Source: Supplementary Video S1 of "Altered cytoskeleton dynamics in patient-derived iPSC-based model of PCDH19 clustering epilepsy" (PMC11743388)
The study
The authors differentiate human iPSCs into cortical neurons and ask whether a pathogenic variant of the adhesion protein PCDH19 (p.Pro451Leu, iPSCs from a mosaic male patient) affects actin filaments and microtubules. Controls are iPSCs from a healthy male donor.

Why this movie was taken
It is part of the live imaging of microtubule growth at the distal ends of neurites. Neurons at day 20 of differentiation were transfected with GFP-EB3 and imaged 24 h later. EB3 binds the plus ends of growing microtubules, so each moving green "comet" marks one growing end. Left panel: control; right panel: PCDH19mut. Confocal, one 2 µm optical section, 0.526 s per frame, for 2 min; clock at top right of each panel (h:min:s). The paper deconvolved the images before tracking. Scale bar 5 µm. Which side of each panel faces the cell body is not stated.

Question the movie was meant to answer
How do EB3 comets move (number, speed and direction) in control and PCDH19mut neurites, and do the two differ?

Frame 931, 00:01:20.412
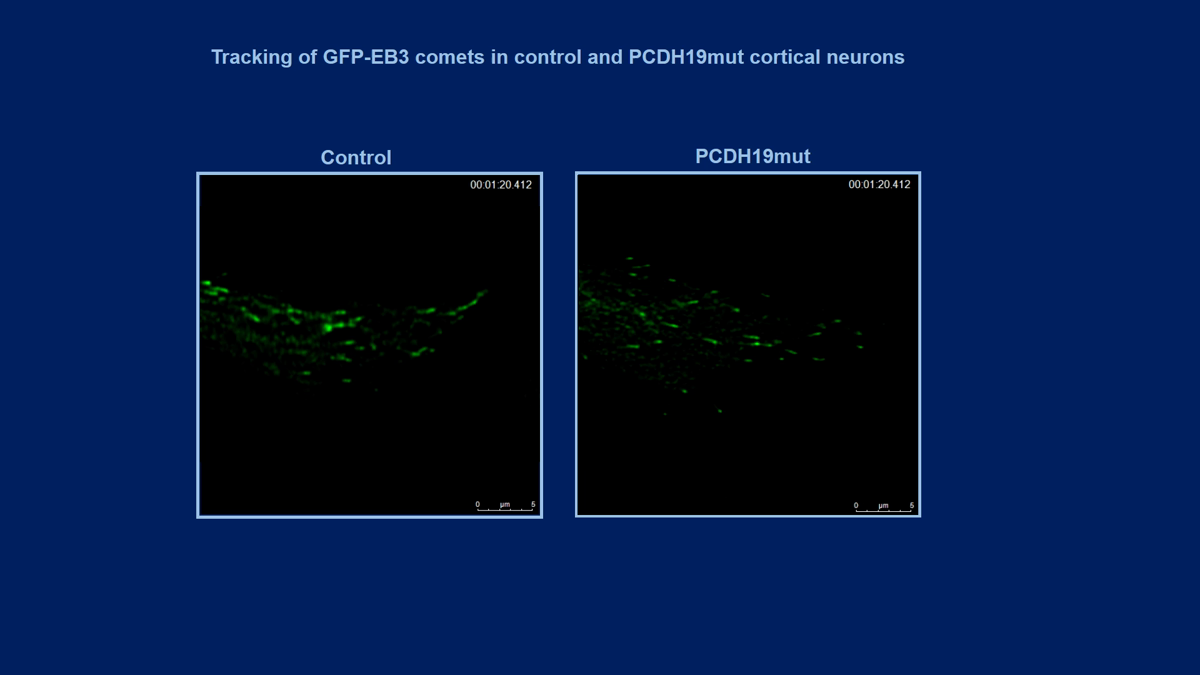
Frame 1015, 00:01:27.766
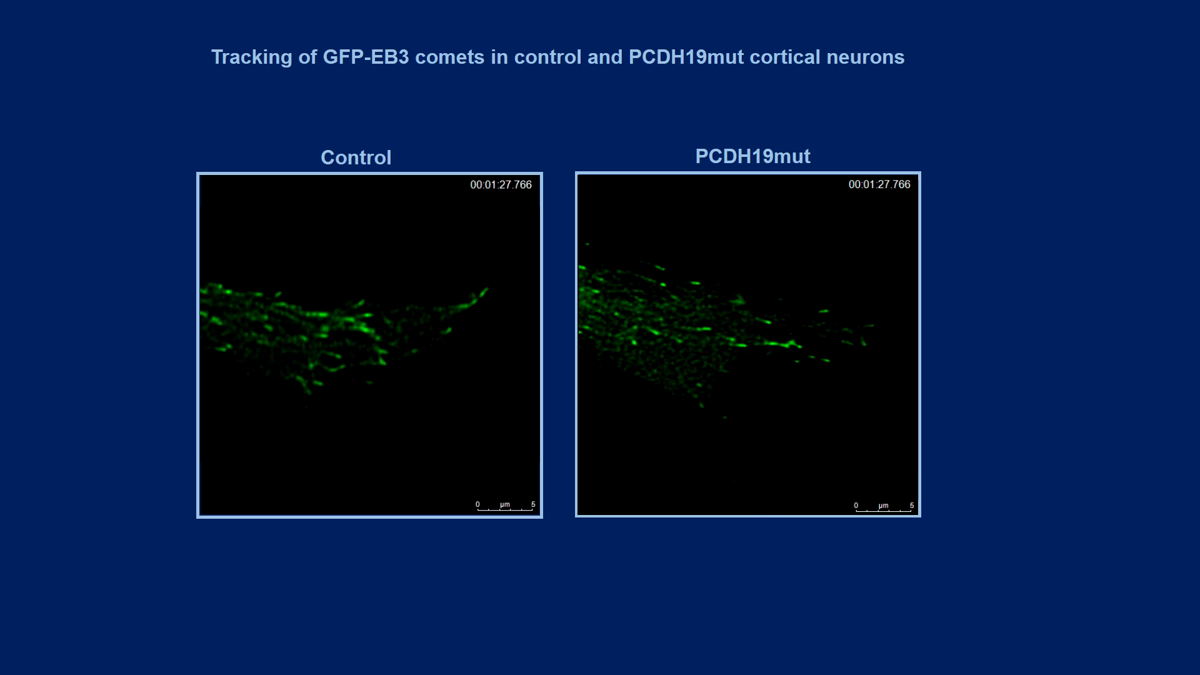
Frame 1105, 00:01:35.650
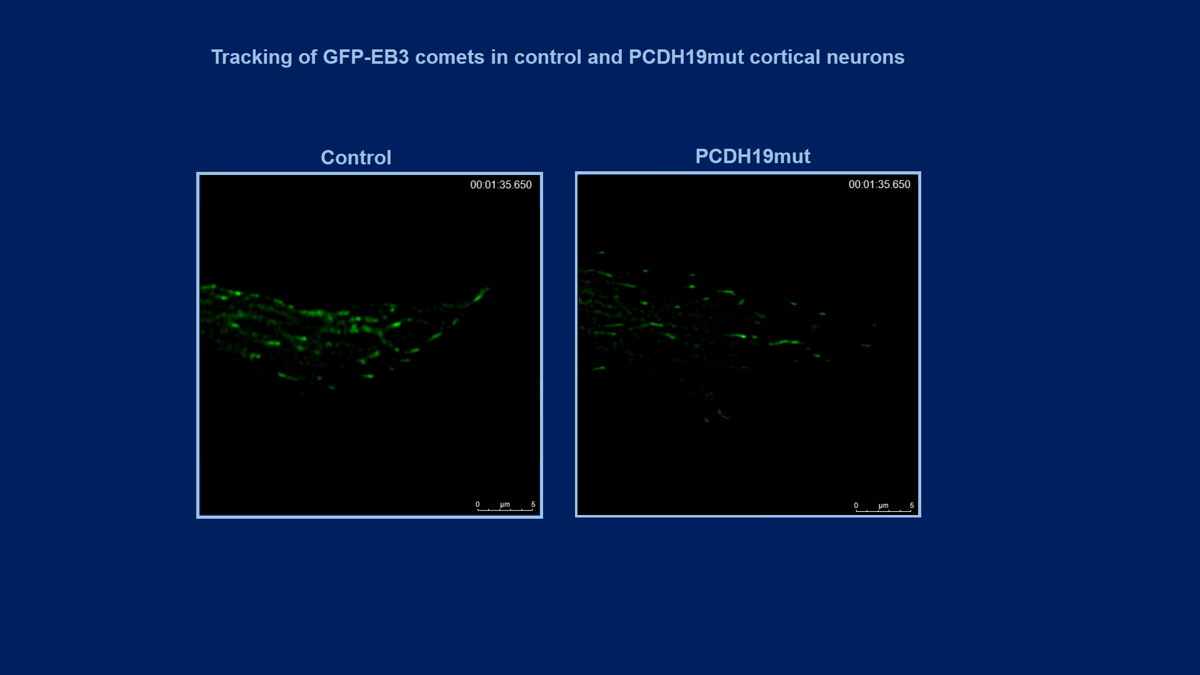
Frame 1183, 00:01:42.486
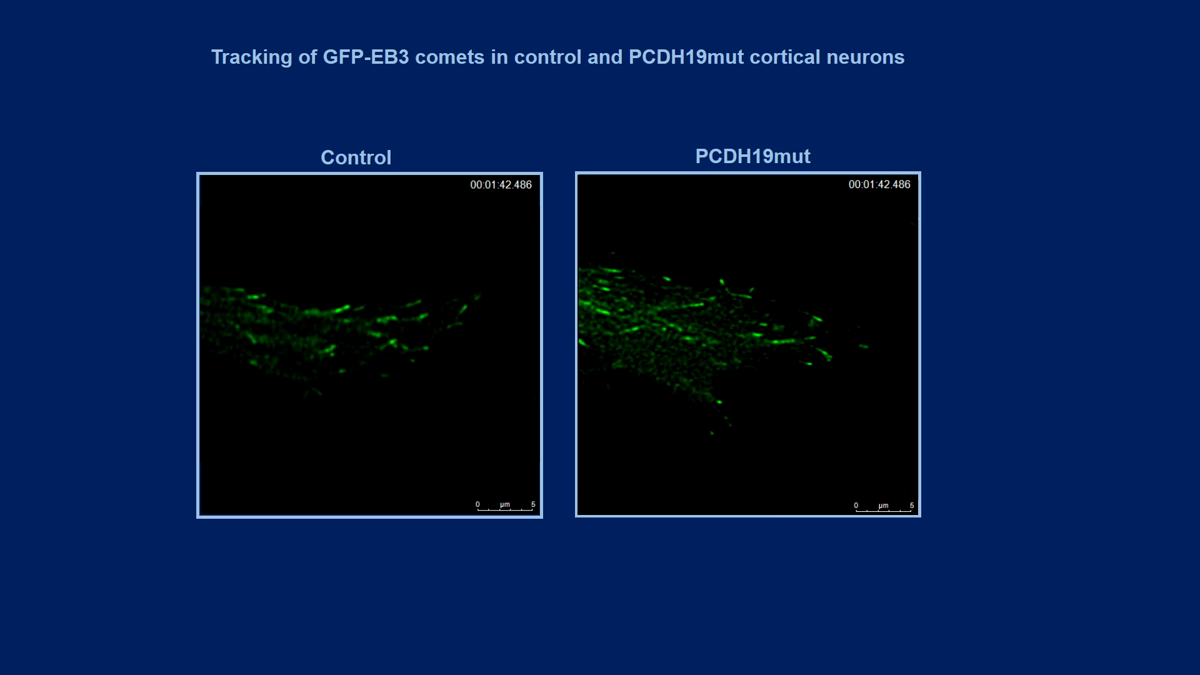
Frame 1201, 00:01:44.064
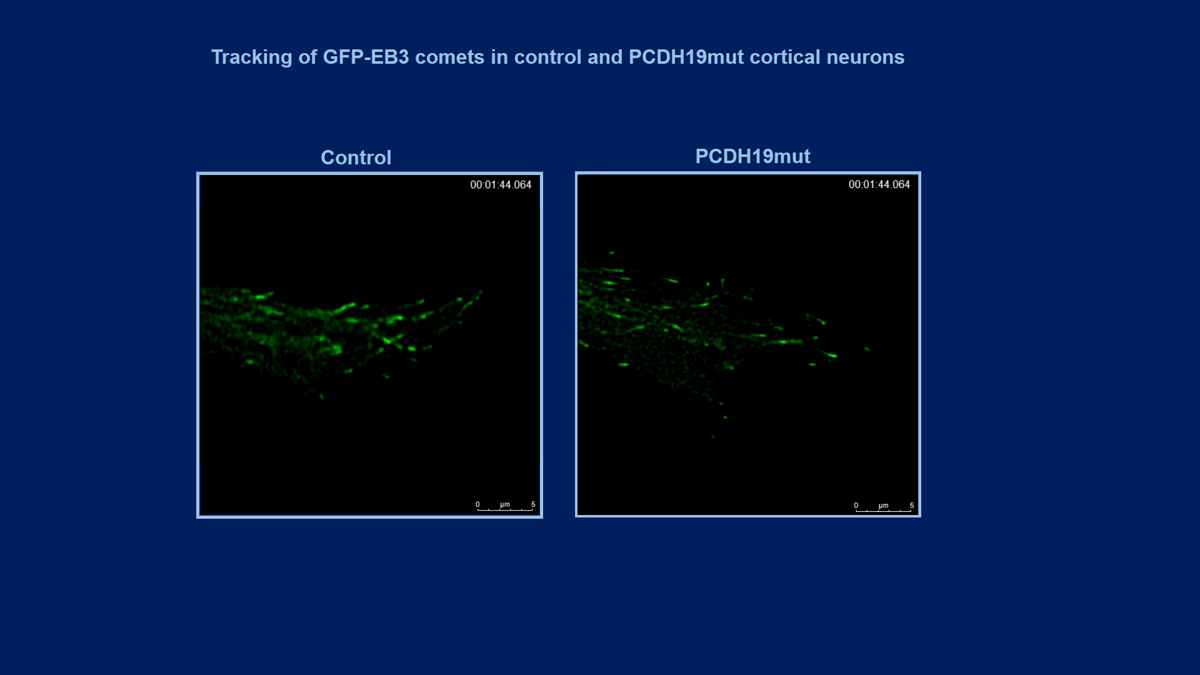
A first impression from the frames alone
A bright knot of growing ends forms, then appears to move distally as a cohort behind a comet-poor distal fan. At about 1:19-1:22 EB3 concentrates in a bright knot in the mid-fan, while the central part of the fan distal to it holds mostly faint speckle; comets persist along its edges and in the narrow extension. By about 1:26-1:29 the bright group lies further out and its leading edge forms a row curving toward the lower margin. By 1:32 it has dispersed and the gap is filling. By eye the knot and its front shift several micrometres over about 10 s, roughly the pace of single comets. The earlier notes recorded only the curved row. Inference: a group of microtubules may have been held at a shared obstacle or restarted together, then grew as a loosely synchronous front after the ends ahead had failed. Independent dynamic instability would not by itself produce a moving dense front with a depleted zone ahead. A local change in neurite height or focus is the main alternative.

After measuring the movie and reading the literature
Bunched growing ends, coordination not shown
Once, in the single healthy-control nerve-cell tip filmed, a tight bright bunch of growing microtubule ends moved outward behind a nearly empty patch; randomly timed growth gives moving clumps just as strong, the empty patch was at most slightly deeper than chance, and the brightest part was too crowded to test.

The first reader saw a bright knot of growing microtubule ends form in a control neurite tip and move outward behind an area with few ends. That is what the pixels show, once, in the one control neurite filmed. At 80-84 s the knot is the brightest clump of the sequence, nearly twice the median, and the fan ahead is at its emptiest. The brightest clump shifts about 4.6 µm in 15 s, 0.31 µm/s, while single ends move at 0.30 µm/s, near the paper's 18.26 µm/min. The curved row is seven comets from scattered starts, largely in separate lanes, some already far out before the knot peaked.

What I could not settle comes first. My tracking does not reproduce the knot: rebuilt from tracks, it is unremarkable, so no track-based test speaks to its density. The gap may be somewhat deeper than chance. Shuffling whole tracks gives p=0.037 for the distal gap and 0.090 for the travelling gap, and pixel shuffles, biased towards significance, give 0 of 150 to p=0.053. Two other gap tests give 0.15 and 0.54. The gap was picked after viewing and these values are uncorrected. Power is low: 12 planted synchronous tracks were found in 65% of trials, six in 23%.

Even so, the proposed cause is not supported. The reader argued that independent growth would not make a moving dense front. It does: ends move the same way at similar speed, so random timing yields travelling clumps as strong (p=0.81, 0.23, 0.45 and, on pixels, 0.31-0.50). If the ends ahead had failed together, track ends there should bunch; they do not (p=0.60 and 0.63). If ends had been held and released, they should pause, then start together. The four resolved tracks in the knot start over 6 s and move at normal speed at once. The clump itself drifted more slowly at first, about 0.2 µm/s, which favours a hold. Few comets crossed the mid-fan beforehand, so the empty area looks like a travelling lull.

A small local burst, or a change in focus or thickness, stays open; there is one optical section and no volume marker. Figure 5 and the passages read show speed and direction, not timing. The nearest paper opened, on actin waves, describes fronts several times slower. I label the finding "not real" for coordinated growth beyond chance, which is not shown; the bright clump itself is real.

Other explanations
Local burst of nucleation or rescue at one site: ~15%. For: several streaks start near the same point at i~142, 152, 166, 174 and the knot splits into 3-4 comets. Against: 27 starts within 15 px are spread from i12 to i219; local counts at i144-162 at most 3 vs 1.1 expected, 5 vs 2.1, 6 vs 4.4. Weak evidence, as starts inside the knot are missed.
Held at an obstacle and released, ends ahead having failed: ~8%. For: blob centroid only ~0.2 µm/s in i146-160; gap deeper than chance in one unbiased test (p=0.037). Against: path streaks look straight from their start; 4 of 4 resolved tracks start moving at once over a 6.3 s spread; distal ends not clustered.
Focus or thickness change: ~12%. For: single 2 µm section, no volume marker; un-normalised mid-fan mean goes from 17-20 to 28 around i148-155. Against: distal speckle (60th percentile 3-6) and visible fan height show no matching step; dim and bright bands travel. Cannot be excluded.
Display, deconvolution, splicing: ~5%. Flicker was normalised and duplicates removed. Deconvolution may exaggerate fusion of comets (inference).

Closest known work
PMC4805541 (Winans 2016; opened, passages read), the nearest: EB1 puncta enriched in and behind actin waves, few in front, comets vanishing at a bottleneck. Same: dense growing ends behind a poor zone, moving distally. Differs: those waves move 2-3 µm/min against ~18 µm/min here, and their comets (20.4 µm/min in neurite) stop at the front. What is left as new: only one unexplained clump with a comet-poor gap ahead, moving at comet speed.
PMC6056669 (Kiss 2018; opened, passages read): EB3 comet number, density and position in growth cones; returned passages describe no collective front. Same: comet density in growth cones. Differs: population statistics.
PMC10752587 (not opened; search result): mechanical coupling coordinates paired microtubule growth in vitro. Same: coordination as an idea. Differs: kinetochore fibres.
PMC11128282 (not opened; search result): augmin and γ-TuRC nucleation in neurons; only a possible mechanism for the burst rival.

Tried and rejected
Slow actin-wave-like front: rejected on speed. Recurrent bands suggested by eye in the wide kymograph: overall variance no greater than shuffles in control (p=0.62 and 0.71; 0.68; pixels 0.20-0.45). Mutant panel: p=0.03 on one of four track statistics, none of the intensity tests; not pursued. Clustering of all starts: p=0.015 came partly from short edge bins and falls to p=0.085 with full bins; mid-fan starts p=0.31. Track-rendered test of knot brightness: invalid, because the tracks do not reproduce the knot. Fixed void steering comets: the dim spot is filled at i152-189.

